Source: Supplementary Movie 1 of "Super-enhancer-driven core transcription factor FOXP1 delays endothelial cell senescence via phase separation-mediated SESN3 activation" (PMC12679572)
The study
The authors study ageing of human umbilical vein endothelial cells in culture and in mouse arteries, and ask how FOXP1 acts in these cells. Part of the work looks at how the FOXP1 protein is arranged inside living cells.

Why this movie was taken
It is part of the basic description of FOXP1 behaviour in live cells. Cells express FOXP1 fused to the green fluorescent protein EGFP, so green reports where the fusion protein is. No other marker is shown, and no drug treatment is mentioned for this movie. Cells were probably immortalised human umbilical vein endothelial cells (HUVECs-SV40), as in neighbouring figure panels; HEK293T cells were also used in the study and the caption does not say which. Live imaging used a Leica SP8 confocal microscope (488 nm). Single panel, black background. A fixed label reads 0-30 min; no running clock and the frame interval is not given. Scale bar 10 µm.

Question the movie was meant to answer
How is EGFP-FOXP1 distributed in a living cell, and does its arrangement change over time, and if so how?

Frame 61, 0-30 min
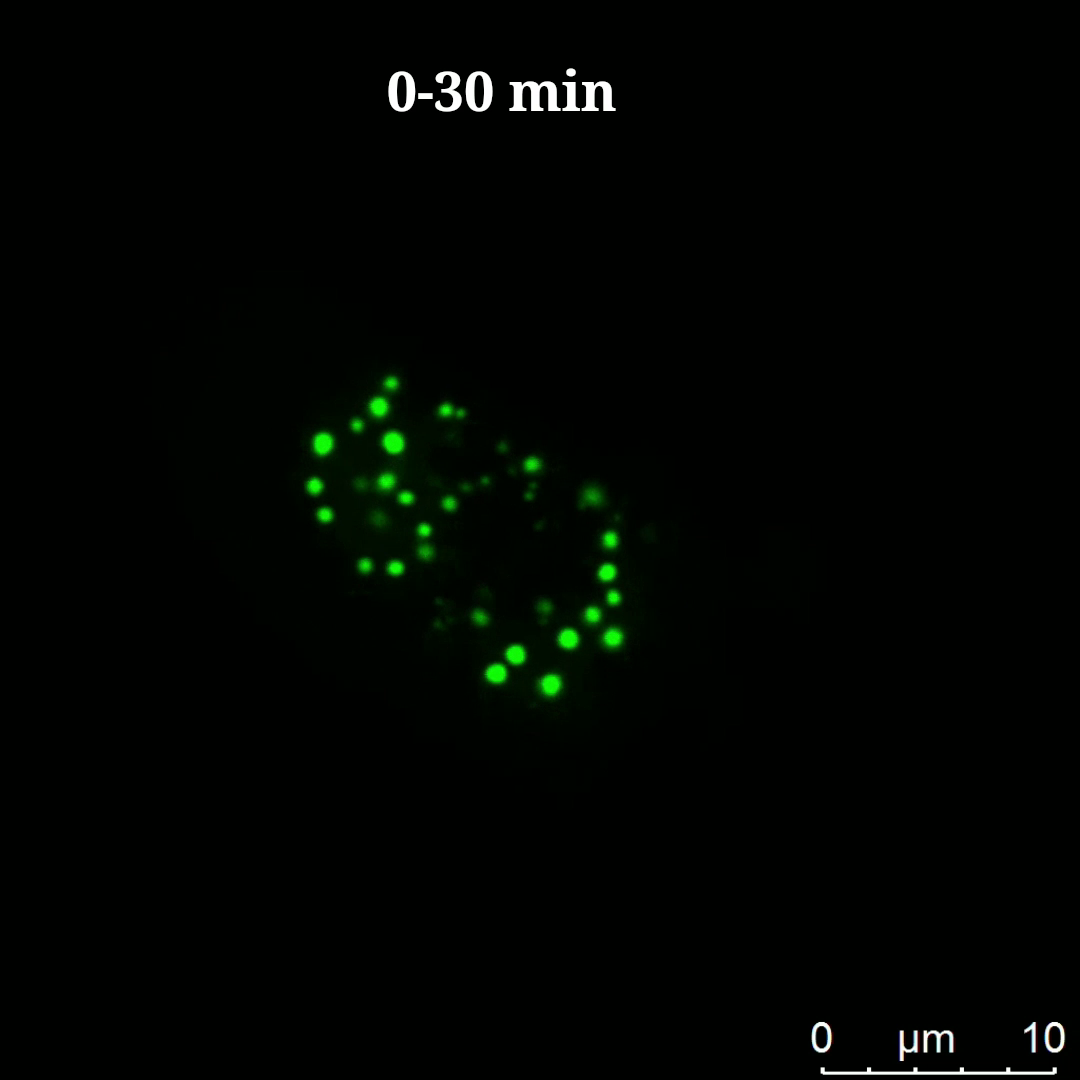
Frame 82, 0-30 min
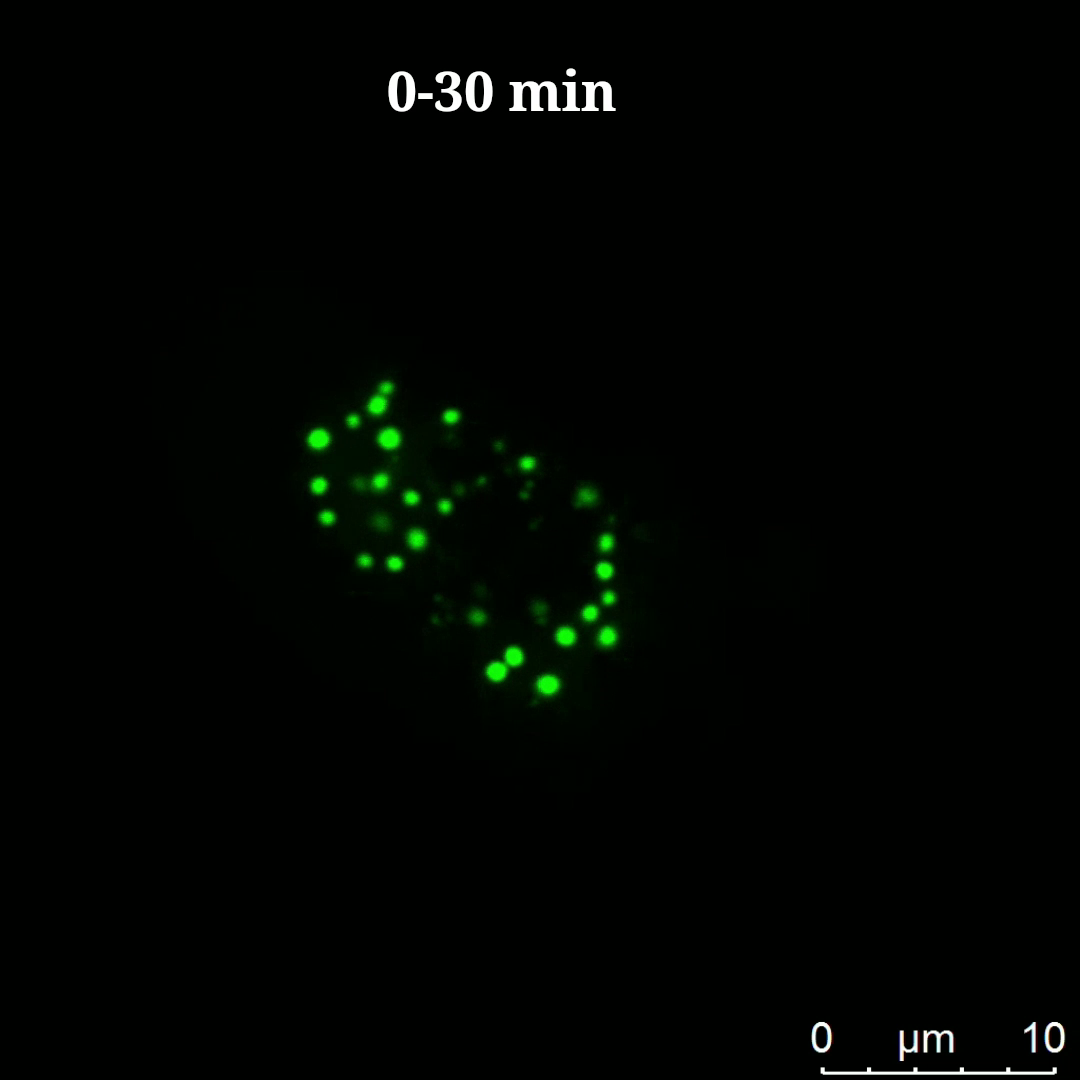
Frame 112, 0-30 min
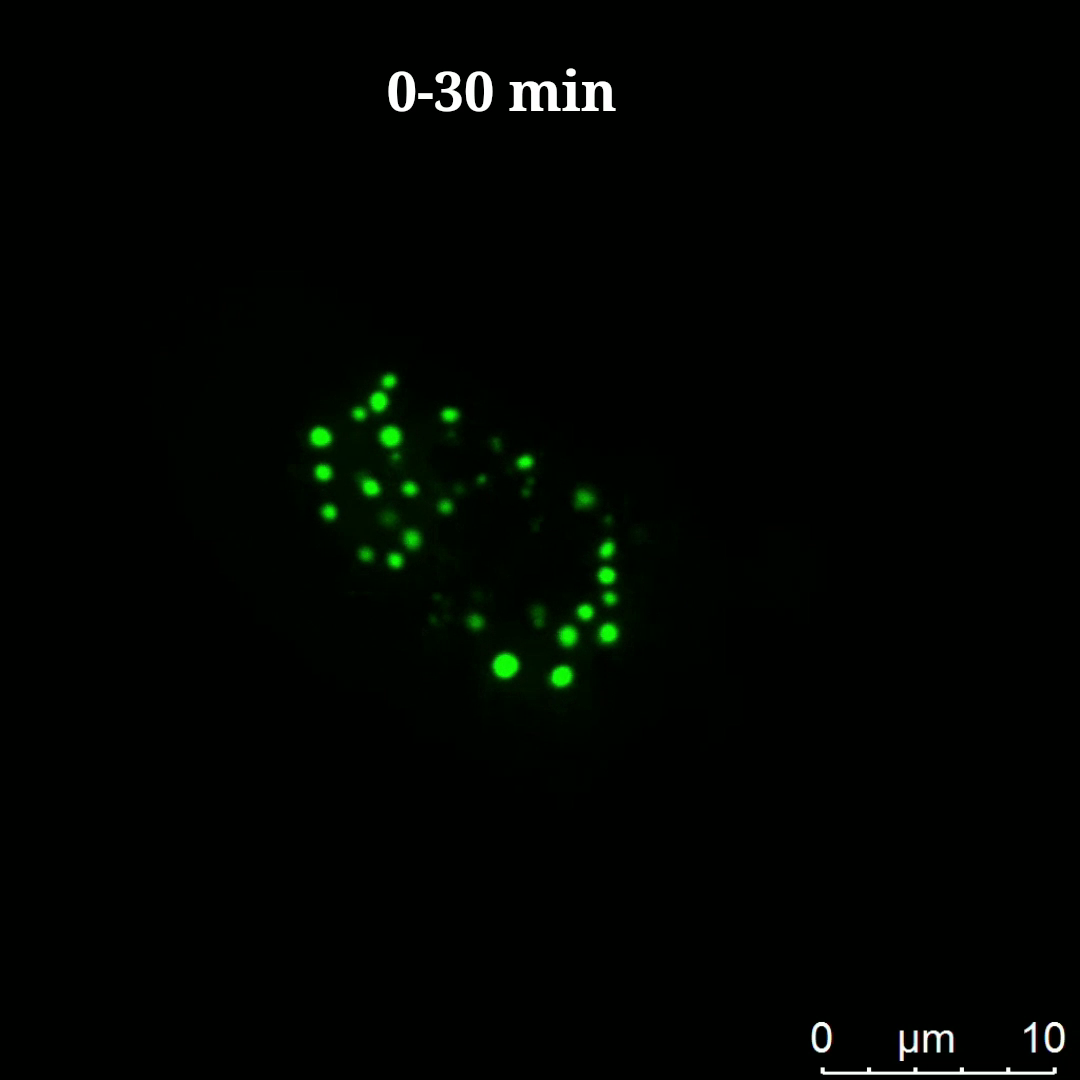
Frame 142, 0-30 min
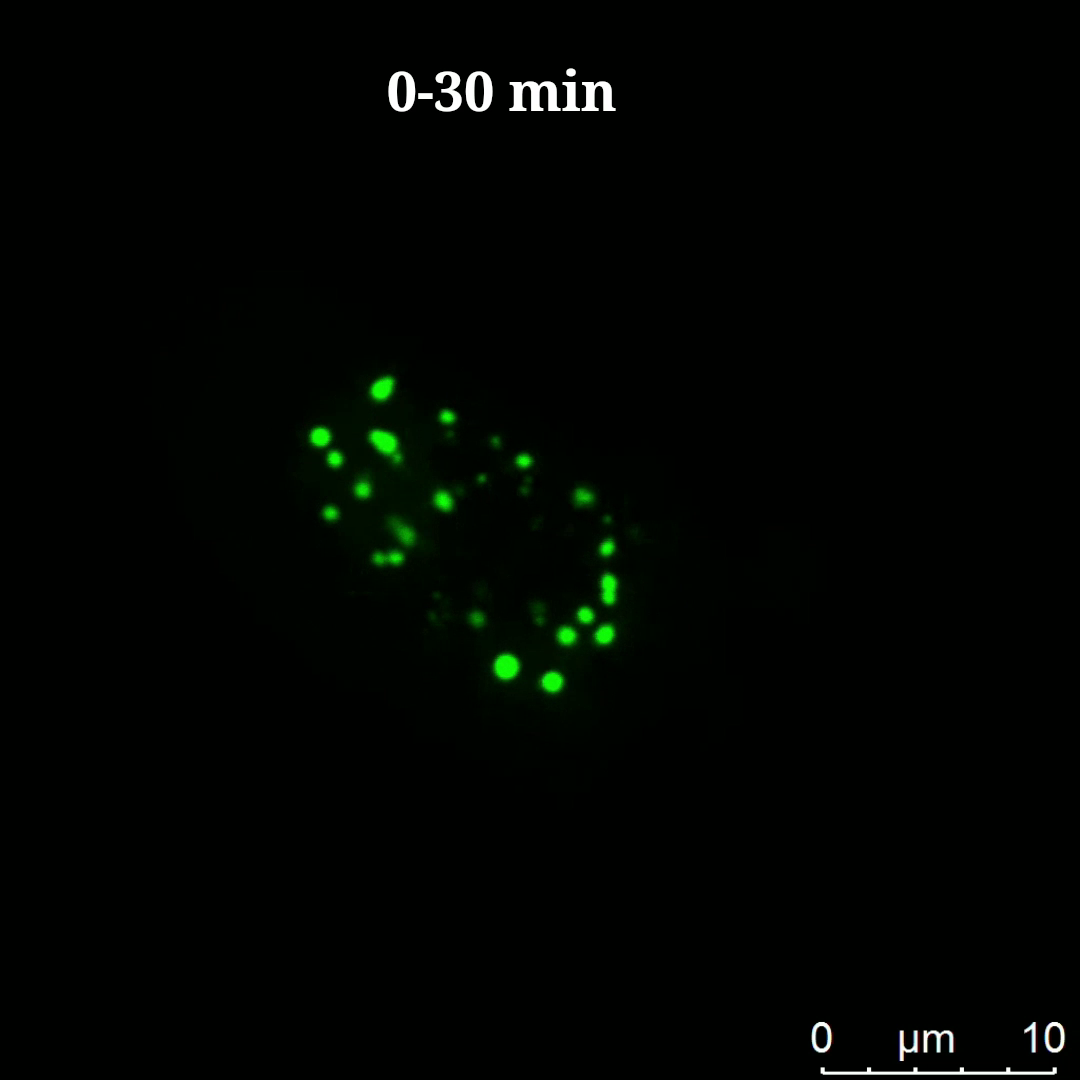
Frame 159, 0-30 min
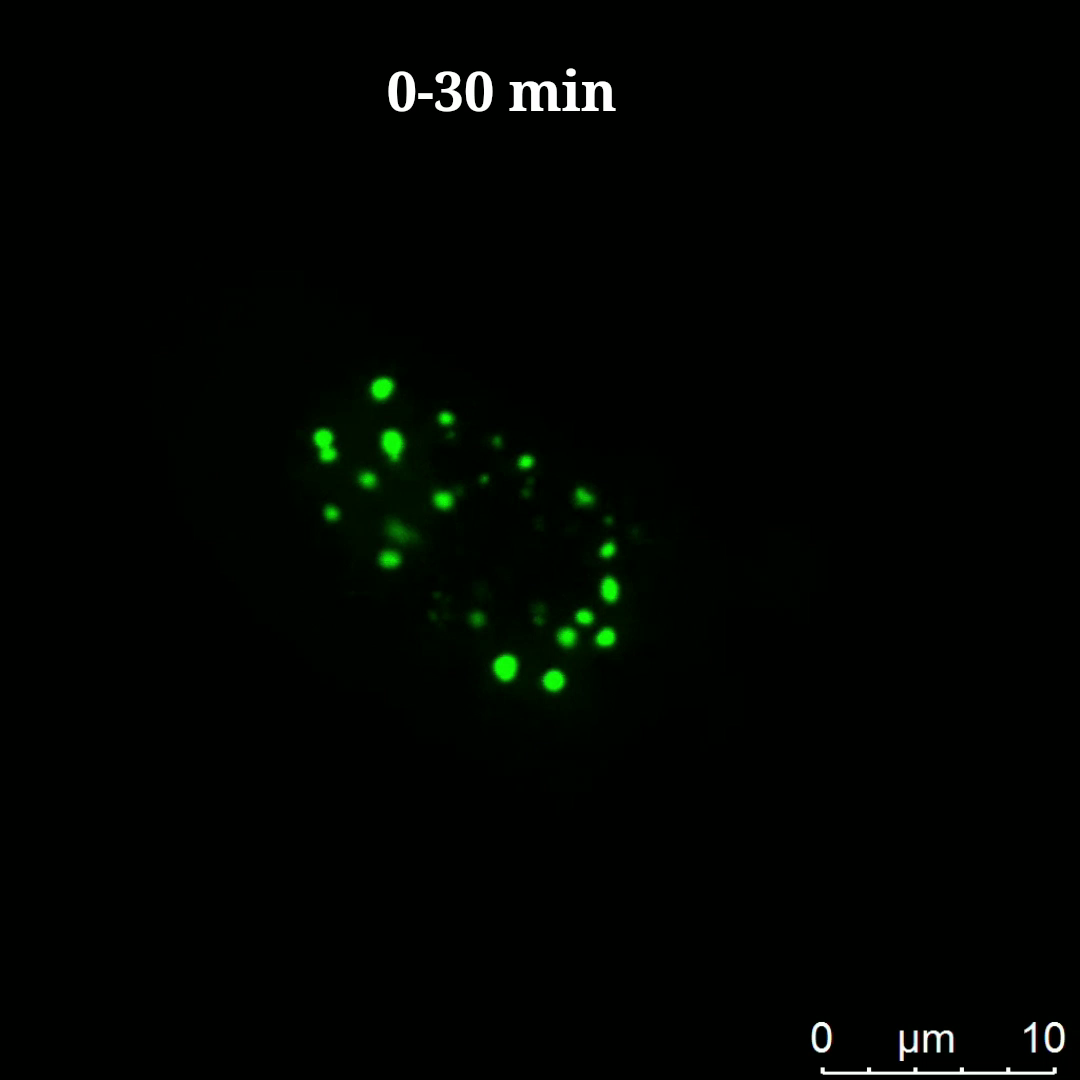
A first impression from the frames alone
Late, near-synchronous burst of droplet mergers across both groups. Seen: after a quieter stretch following the large lower fusion (about frames 91-122), at least five separate pairs touch, join or begin joining between frames 131 and 159. These are the outer-tip pair, the inner pair, the small droplet meeting the large upper one, the lower-rim pair of the upper group and the pair on the lower arc; the outer-edge pair reaches contact too. Established: coalescence of a thinning droplet population should usually slow as the spacing between droplets grows. Inference: a late acceleration in distant places hints at a shared cause, such as chromatin loosening, nuclear volume change, light stress or a change in droplet surface properties. With so few events, chance clustering remains possible.

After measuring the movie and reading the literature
Late run of droplet mergers, not unique
In the one living cell filmed, five pairs of glowing FOXP1 droplets merge during the last six minutes, but about five merged in a similar stretch earlier in the half hour, so a sudden shared trigger is not needed, although one film cannot rule it out.

This concerns one cell in one movie. Neither of the other two movies can test it, and chromatin motion, light dose and depth were not recorded, so the cause of the merger timing is untested.

FOXP1 tagged with EGFP forms round droplets in this nucleus, and the paper uses the film to show that they fuse. The first reader saw a late burst of mergers and suggested a shared cause.

The mergers are real. The film holds 16 images, each repeated about ten times, and Fig 5F, which shows the same cell, puts them 2 min apart. The burst spans three intervals. Five of the six named pairs join; the outer-edge pair only touches. Four of the five were measured, and all four pass from two lobes to a rounder body with most of their brightness kept, as does the obvious large fusion used as a positive case.

The burst is not unique. Five contacts also fall between T4 and T7. Over twelve detector settings the late loss of droplets is larger in five, equal in three and smaller in four. Counted per droplet still present, it is larger in nine, which favours the reader. Between the runs lies a lull with one contact.

With 11-13 clear contacts, a window as busy as the busiest arises by chance in 28-53% of trials. The last window alone gives 0.005-0.05, but it was chosen after looking. A crude diffusion simulation almost never produced a late run, though it fits the early counts badly. Chance is thus adequate, not proven.

Most late pairs were already closing in the lull: five of six, by 0.22-0.88 um, against a median of 0.05 um for 32 other close pairs. The tip pair was not. Since pairs chosen for later touching tend to show this, it speaks only weakly against a sudden trigger.

Motion in the upper group rises late, less so without merging droplets, of which few remain. The lower group, where one late merger occurs, shows no rise. The upper lobe seems a fifth smaller by area, but a droplet triangle shows no steady shrinkage.

The source reports fusion without timing; Figs S9-S11 add none. Slow condensate coalescence under chromatin constraint is known, nearest in PMC10104779, and forcing or deformation is known to speed it. What is left as new is uneven timing in one cell.

Side note: the paper's one "fission" example may be a neighbour arriving and fusing, which is unproven.

Verdict: real late mergers, most simply ordinary coalescence at an irregular pace.

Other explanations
1) Slow shrinkage or deformation of the upper lobe gathers droplets; about 20%. For: bright area of the lobe falls 29607 to 23471 pixels, 21%; affine fits shrink the upper group in 11 of 15 intervals; other close pairs also close slightly. Against: the area includes droplet glow; a triangle of 3 unmerged droplets shows no steady trend, 5026, 4973, 5107, 5607, 4492 px2; 1 of the 5 late mergers is in the lower group.
2) A nucleus-wide change at about T12 (chromatin loosening, light stress, droplet surface); about 10%. For: upper-group residual motion rises from median 1.7-3.8 px up to T11 to 3.3-5.0 px after; non-merging droplets 0.06-0.17 um per interval before T12 and 0.13-0.21 after, only 4-11 droplets; per-droplet loss larger late. Against: the first measure includes merging pairs; the lower group shows no rise (1.2-1.6 px late, 1.0-2.8 before). Untested: chromatin, light dose.
3) Focus drift or depth overlap fakes the mergers; about 5%. For: signal falls 15%, sharpness declines late, rim pair loses 12%. Against: necks and rounding in 4 of 4 measured.
4) Repeated frames make the mergers look more simultaneous: true of the presentation.

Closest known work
All opened as passages, not in full. Nearest: PMC10104779, nuclear condensates coalesce slowly under chromatin constraint and nearly always merge on contact; same process, but size statistics over many cells and no timing runs in the passages read. PMC12679572 (source): same cell, fusion shown, no timing. PMC12254321: condensate number falls by Brownian coalescence, and chromatin treatment slows coarsening. PMC8613291: simulation, chromatin barrier to nucleolar merging. PMC9424315: cytoplasmic forces speed nuclear droplet collisions in oocytes. PMC11574006: nuclear deformation raises fusion and fission of nuclear bodies. PMC7946874: Hes repressor droplets in Ciona, occasional fusions suggested as nuclei shrink; closest to rival 1. Left as new: only the uneven timing of 11-13 contacts in one cell. Seven searches found no paper on time-clustered mergers (30 are those shown as search results; the set is open-access only).

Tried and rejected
Free Brownian coalescence from T0 positions: merged too many droplets at once and too few later; not used as a null, but its failure to give late runs goes against my reading. First event list misplaced some contacts by one interval; replaced by the list in a check. Single-pair backward tracks used as proof of slow approach: the rim pair's drop at T4-T5 coincides with one partner itself merging, and the tip pair's track is irregular; replaced by the comparison with 32 other pairs. Raw track gains and losses as mergers: clipped flat droplets give false splits. Upper-group motion as proof of loosening: few droplets remain. Triangle as contraction measure: no trend. Interior haze of the upper group: 14 to 13 by the 25th percentile, but 11 to 6 by the 10th in a larger box, which includes the retreating edge.

